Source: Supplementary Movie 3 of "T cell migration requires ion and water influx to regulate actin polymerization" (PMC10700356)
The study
The authors examine how mouse naive CD4+ T cells move in response to the chemokine CCL21, and what the kinase WNK1, the related kinase OXSR1 (phosphorylated by WNK1) and the ion co-transporter SLC12A2 (a target of OXSR1) do in these cells. They use mutants, inhibitors and live imaging.

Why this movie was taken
To follow tagged pathway proteins in living cells. Four stacked panels, labelled top to bottom: EV-GFP (GFP alone, the control), GFP-WNK1, GFP-OXSR1 and GFP-SLC12A2. The tagged proteins are human, with GFP at the N-terminus, expressed from a retroviral vector. Cells are under agarose containing CCL21, on a surface coated with the integrin ligand ICAM-1. Confocal microscopy, a single plane close to the coverslip. Colour shows GFP intensity: yellow high, blue-black low. There is no separate membrane or nuclear marker. One frame every 15 s; printed clock (min:s) from 00:00 to 02:15. Scale bar 5 µm according to the caption.

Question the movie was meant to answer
How is each GFP-tagged protein distributed within a T cell exposed to CCL21, compared with GFP alone, and does that distribution change over time?

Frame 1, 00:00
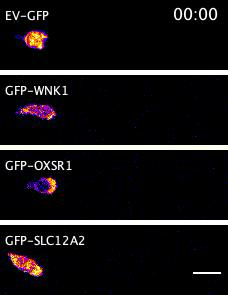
Naive CD4+ T cells sense CCL21 through the receptor CCR7, which polarises them into an actin-rich leading edge, a cell body holding the large nucleus, and a trailing uropod. Here the agarose confines them against ICAM-1, which the integrin LFA-1 can grip. From other work, active WNK1 phosphorylates OXSR1, which switches on SLC12A2, a transporter that carries Na+, K+ and Cl- inward, with water following by osmosis. If this pathway sits at one pole, ion and water entry could be concentrated there and perhaps help push the front forward; the movie tests the location, not the flux.

The cells are already polarised. The GFP-alone and OXSR1 cells each have a rounded body with a thin, dim tail, probably the uropod, so their fronts should lie opposite; movement must confirm this. Free GFP fills the body, as expected of a small protein that also enters the nucleus. OXSR1 instead forms a crescent at the presumed front around a dim centre, probably the nucleus excluding it. WNK1 is patchy, with bright spots towards both ends of its elongated cell. SLC12A2 is spread along its cell and somewhat stronger at one end. A thicker cell region could also raise signal, so GFP alone is the essential comparison.

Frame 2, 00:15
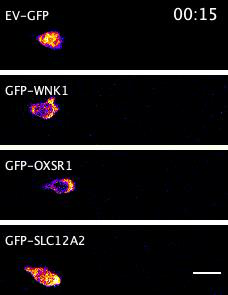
All four cells are crawling, and movement confirms the fronts: each body advances away from its tail. Using the caption's 5 µm bar, the GFP-alone, OXSR1 and SLC12A2 cells covered about 3-4 µm in 15 s, or 11-15 µm/min. The bar deserves caution: by it these cells are only 5-7 µm long, about half the length of untreated T cells in the paper's other movies, so distances and speeds may be underestimated by up to twofold. OXSR1 keeps its crescent at the leading edge while the whole cell moves, so the enrichment travels with the front, ahead of the dim probable nucleus. Free GFP still fills its body and is weak in the front fringe, which argues against a thicker front explaining the crescent. SLC12A2 is now strongest at the leading tip but still extends into the tail.

The WNK1 cell moved differently: its rear drew in by about 2 µm while its front barely advanced, broadened and sent out a side protrusion. WNK1 is equally bright in that protrusion and along the front margin, with a weaker rear patch remaining. The rear was probably pulled in by actomyosin contraction while the front explored a new direction; whether WNK1 precedes or follows the protrusion cannot be resolved at this interval.

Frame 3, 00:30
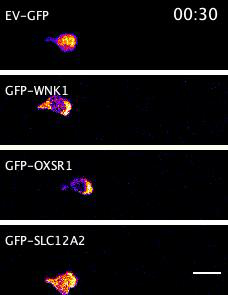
The WNK1 cell has resumed crawling and settled on one front: its bright side protrusion is gone, leaving a dim bulge on that flank, and its leading edge advanced about 2 µm. WNK1 now forms a compact crescent there, so its strongest pool follows the surviving front. WNK1 had been just as bright in the lost protrusion, however, so being rich in WNK1 did not save it. A second pool fills the tapered rear, with a dim centre between them that is probably the nucleus. Nuclear exclusion could squeeze WNK1-containing cytoplasm towards both poles, so the rear signal need not mean binding there.

OXSR1 also has a dim centre, yet stays concentrated in front and weak in the rear as its cell moves about 3 µm, so nuclear exclusion alone does not readily explain its front bias. Free GFP fills the rounded body and is dim in the drawn-out uropod, but because it enters the nucleus it is an imperfect control for excluded proteins.

The SLC12A2 cell broadens as it advances and pushes out sideways, with the end of that protrusion cut off by the field edge. SLC12A2 brightens its front margin but remains throughout the cell, making its bias the weakest of the three.

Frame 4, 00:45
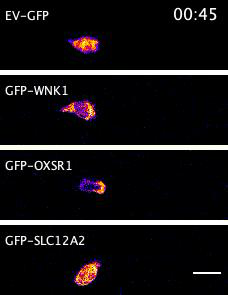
The WNK1 cell has committed to its chosen front and now crawls persistently. Both ends advance about 4 µm (roughly 17 µm/min), so protrusion and rear retraction are matched. WNK1 keeps its leading-edge crescent, now spread along a broader front, along with its tapered rear pool and dim middle. This two-pole pattern therefore travels with the cell and is not just a leftover from the turn.

The OXSR1 cell narrows and its tail dims to a faint trace, either drawn in or thinned out of the focal plane. OXSR1 still caps the front while the rear cytoplasm stays dim, so its polarity survives the shape change. The GFP-alone cell also shortens its tail and elongates, yet free GFP fills its body without a front crescent.

The SLC12A2 cell turns sharply: it abandons its side protrusion and old tail, and its long axis swings to a new heading as it becomes a smooth oval with a small, dim tip on its advancing side. SLC12A2 is spread through the oval and is no longer brightest at the front, so its earlier bias did not survive the reorientation.

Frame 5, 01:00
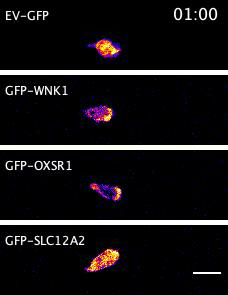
The two kinases trade rear patterns while both keep their front pools, so the leading edge is their steadier location. The WNK1 cell pulls in its rear by about 4 µm while its front gains 3 µm, and the bright rear pool vanishes as the taper shortens. WNK1 now peaks along the front, mostly at one corner. The OXSR1 cell lengthens into a tail with a bright end, while its front crescent remains brighter and the middle stays dim. These rear pools are probably cytoplasm gathered behind the nucleus, though a tail moving through the focal plane could also explain their coming and going.

The GFP-alone cell advances nearly 4 µm, trailing a thin uropod. Free GFP brightens in a small wedge at the front, probably thicker cytoplasm within a thin, dim fringe, so brief front brightness alone does not prove recruitment.

The SLC12A2 cell stretches along its new heading with a blunt front and tapered rear, completing its turn; SLC12A2 remains distributed throughout, only slightly brighter toward the front.

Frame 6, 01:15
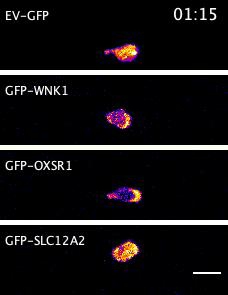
All four cells keep crawling, their fronts gaining 3-4 µm, and OXSR1's polarity sharpens. The OXSR1 cell straightens into a teardrop; its front crescent thickens and brightens while the tail pool weakens. Cytoplasm may be moving forward past the nucleus, but a change in focus could also shift this balance. Free GFP now brightens in the swollen tip of its own uropod too, supporting the idea that OXSR1's rear pool is mainly cytoplasm rather than specific recruitment. Free GFP also has a small bright spot near its front, but still fills the body without a dim nuclear region.

The WNK1 cell draws in its rear slightly faster than its front advances, becoming rounder. WNK1 lines the front as a crescent, with only patchy signal behind.

The SLC12A2 cell pulls in its rear by nearly 5 µm and rounds up. SLC12A2 stays spread across it, without a front crescent. As a membrane protein, it may be seen face-on in the lower membrane, which could mask a modest edge bias.

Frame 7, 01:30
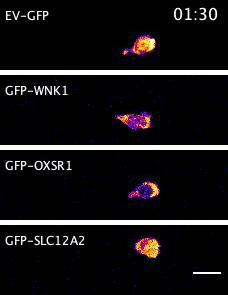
The WNK1 cell stretches again because its front gains about 3.6 µm while its rear advances less than 2 µm, and WNK1's bright rear pool returns along with the taper. The pool vanished when the rear rounded up, so it appears to track cell shape, as expected of cytoplasm collecting behind the nucleus. WNK1 also persists along the front, strongest toward one corner, though here the two ends are more nearly matched.

The OXSR1 cell advances about 3 µm as its dim centre rounds up. OXSR1's crescent thins and spreads along one flank, probably because the nucleus has moved closer to the front, yet it still far outshines the tail. Free GFP remains bright through its body and in a beaded uropod tip, again with a modest front highlight.

The SLC12A2 cell broadens into two front lobes separated by a notch, possibly competing protrusions. SLC12A2 fills both and dims only in a patch toward the rear, perhaps over the nucleus, so its front bias remains weak.

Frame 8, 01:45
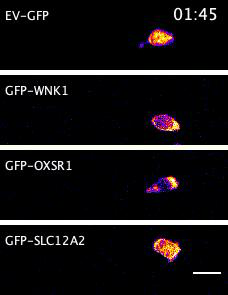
The WNK1 cell lunges forward: its rear snaps in by about 6 µm while its front gains 5 µm, turning the stretched cell into an oval, probably through actomyosin contraction and release of rear adhesions. The bright rear pool disappears with the taper, again linking it to cell shape. WNK1 now concentrates in a narrow leading tip on the side of its previously brighter front corner, ahead of a large dim region that is probably the nucleus. That corner may have guided the advance, but one instance cannot show cause, and cytoplasm gathering ahead of the nucleus could contribute.

The other cells advance 3-4 µm. OXSR1 gathers from its flank into a thick front cap, with weaker spots in the lengthened tail. Free GFP still fills its body as its front narrows, while its uropod tip fades, so tail brightness is variable even without a tagged protein. The SLC12A2 cell loses its notch, merging the lobes into one broad front with a small, dim side projection; SLC12A2 remains distributed throughout.

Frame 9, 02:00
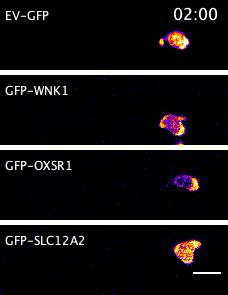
The WNK1 cell stalls and splits its front: a slender, dim projection and a broader lobe, strongly enriched in WNK1, now flank a notch, while the front gains only about 1 µm. The lobes probably compete, but WNK1's unequal distribution could reflect their thickness. Another GFP-positive structure, probably a neighbouring cell, has come to within about 1 µm of the WNK1-rich lobe, so an encounter could also explain the stall. WNK1 also brightens along the rear although the rear stays rounded, so my link between this pool and a tapered tail was too strict.

The OXSR1 cell advances about 3.6 µm as its bright tail pool fades, leaving a faint tail trace, thinned or mostly out of focus. OXSR1 caps the front ahead of a dim oval, probably the nucleus, showing that its front pool does not depend on a bright tail pool.

The SLC12A2 cell also forks as it advances about 3.6 µm, with SLC12A2 in both lobes and at the rear. Free GFP brightens in its uropod tip and at one front corner, its strongest front highlight so far, but still fills the body, unlike OXSR1.

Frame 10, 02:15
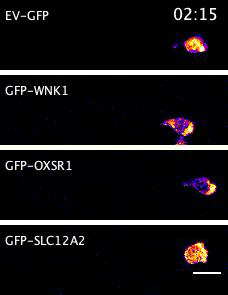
The WNK1 cell resolves its split front in favour of the WNK1-rich lobe. The slender projection disappears and a single front advances about 1.5 µm, lined by a WNK1 crescent. Its rear hardly moves, so the cell stretches into a taper with a second WNK1 pool behind the dim centre. The probable neighbouring cell now touches the cell's flank beside this lobe, so contact may have slowed the cell or favoured that side. WNK1 marks the surviving front, but this cannot show that it selected it.

The OXSR1 cell advances about 3 µm with its front cap intact, its sharpest front-to-rear contrast of the movie, and its dim tail easier to see. The SLC12A2 cell slows to about half its previous pace as it pulls its two lobes back into short bumps on a rounder body, with SLC12A2 still throughout and slightly brighter along the bumpy front margin. Free GFP fills its body, with a bright front spot and a fading uropod tip.

Across these single cells, OXSR1 is the most stably front-biased, WNK1 favours the front with variable rear pools, and SLC12A2 is only weakly polarised.

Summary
On ICAM-1 under CCL21-containing agarose, polarised T cells crawl by extending a front and pulling in the rear. From other work, WNK1 activates OXSR1, which activates SLC12A2 to import ions, with water following. Front-localised signalling could therefore help swell or push the leading edge, but this movie shows protein location, not activity or flux.

All four cells travelled persistently, their fronts gaining roughly 24-29 µm in 2 min 15 s (about 11-13 µm/min) by the caption's 5 µm bar. That bar makes the cells only 5-7 µm long, about half the length of untreated T cells in the paper's other movies, so true distances and speeds may be up to twice as large. Their shared heading is not evidence of chemotaxis, since no gradient is described. OXSR1 capped the front from 00:00 to 02:15, ahead of a dim centre, probably the nucleus. WNK1 began patchy, then formed a front crescent (00:30) that persisted through a lunge (01:45) and a split and resolved front (02:00-02:15), while a probable neighbouring cell came into contact. Its rear pool came and went, usually with a tapered rear. SLC12A2 stayed throughout its cell as it turned (00:45-01:00) and as lobes formed and withdrew. Free GFP filled the body, with occasional front highlights.

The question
The movie answers partly. OXSR1 is clearly and stably concentrated at the leading edge in every frame: its front quarter is about 2.7-3.7 times as bright as the middle of the cell, against 0.6-1.2 for free GFP. WNK1 favours the front from 00:15 (about 1.5-2.7 times the middle), but its distribution fluctuates, with a rear pool at 00:30-00:45, 01:30 and 02:15 and little at 01:00 and 01:45. SLC12A2 is spread throughout (1.0-1.4 times), barely beyond free GFP, with its clearest front bias at 00:15.

The limits are one cell per construct, a single plane, overexpressed human proteins and no membrane or volume marker. Free GFP enters the nucleus and also brightens at the front (most at 01:30 and 02:00), so it does not fully control for cytoplasm gathered ahead of the nucleus.

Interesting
First, SLC12A2 is widespread while OXSR1 is front-biased. Front kinase might activate an evenly distributed transporter locally. In other work, phosphorylated WNK1, OXSR1 and SLC12A2 all localise to the leading edge of CD4+ T cells migrating to CCL21 (PMC13760500), which fits this idea. GFP-SLC12A2 may still include internal or inactive protein, and where ions and water enter is not shown here; a local chloride or volume readout in live cells would test it.

Second, WNK1's rear pool mostly appears with a tapered rear (00:30, 01:30, 02:15) and weakens on rounding, which suggests cytoplasm squeezed behind the nucleus. I am only moderately sure, because the rounded rear at 02:00 was an exception and one cell gives few cycles. Naive CD8+ T cells confined under agarose gather endo-lysosomes at the uropod when given CCL19 (PMC13503823), so WNK1 on rear organelles is another possibility. Volumetric ratio imaging against a nucleus-excluded fluorescent protein, with an organelle marker, would distinguish these.

Third, when the WNK1 cell's front split, the WNK1-rich lobe survived (02:00-02:15). WNK1 might stabilise a protrusion, or merely collect in the thicker one. Confidence is low: an earlier side protrusion was as rich in WNK1 as the front (00:15) yet was lost by 00:30, and the surviving lobe lay beside the touching neighbour. Faster imaging with an actin marker across many forks, away from other cells, would show which comes first; locally recruiting or inhibiting WNK1 would test cause.

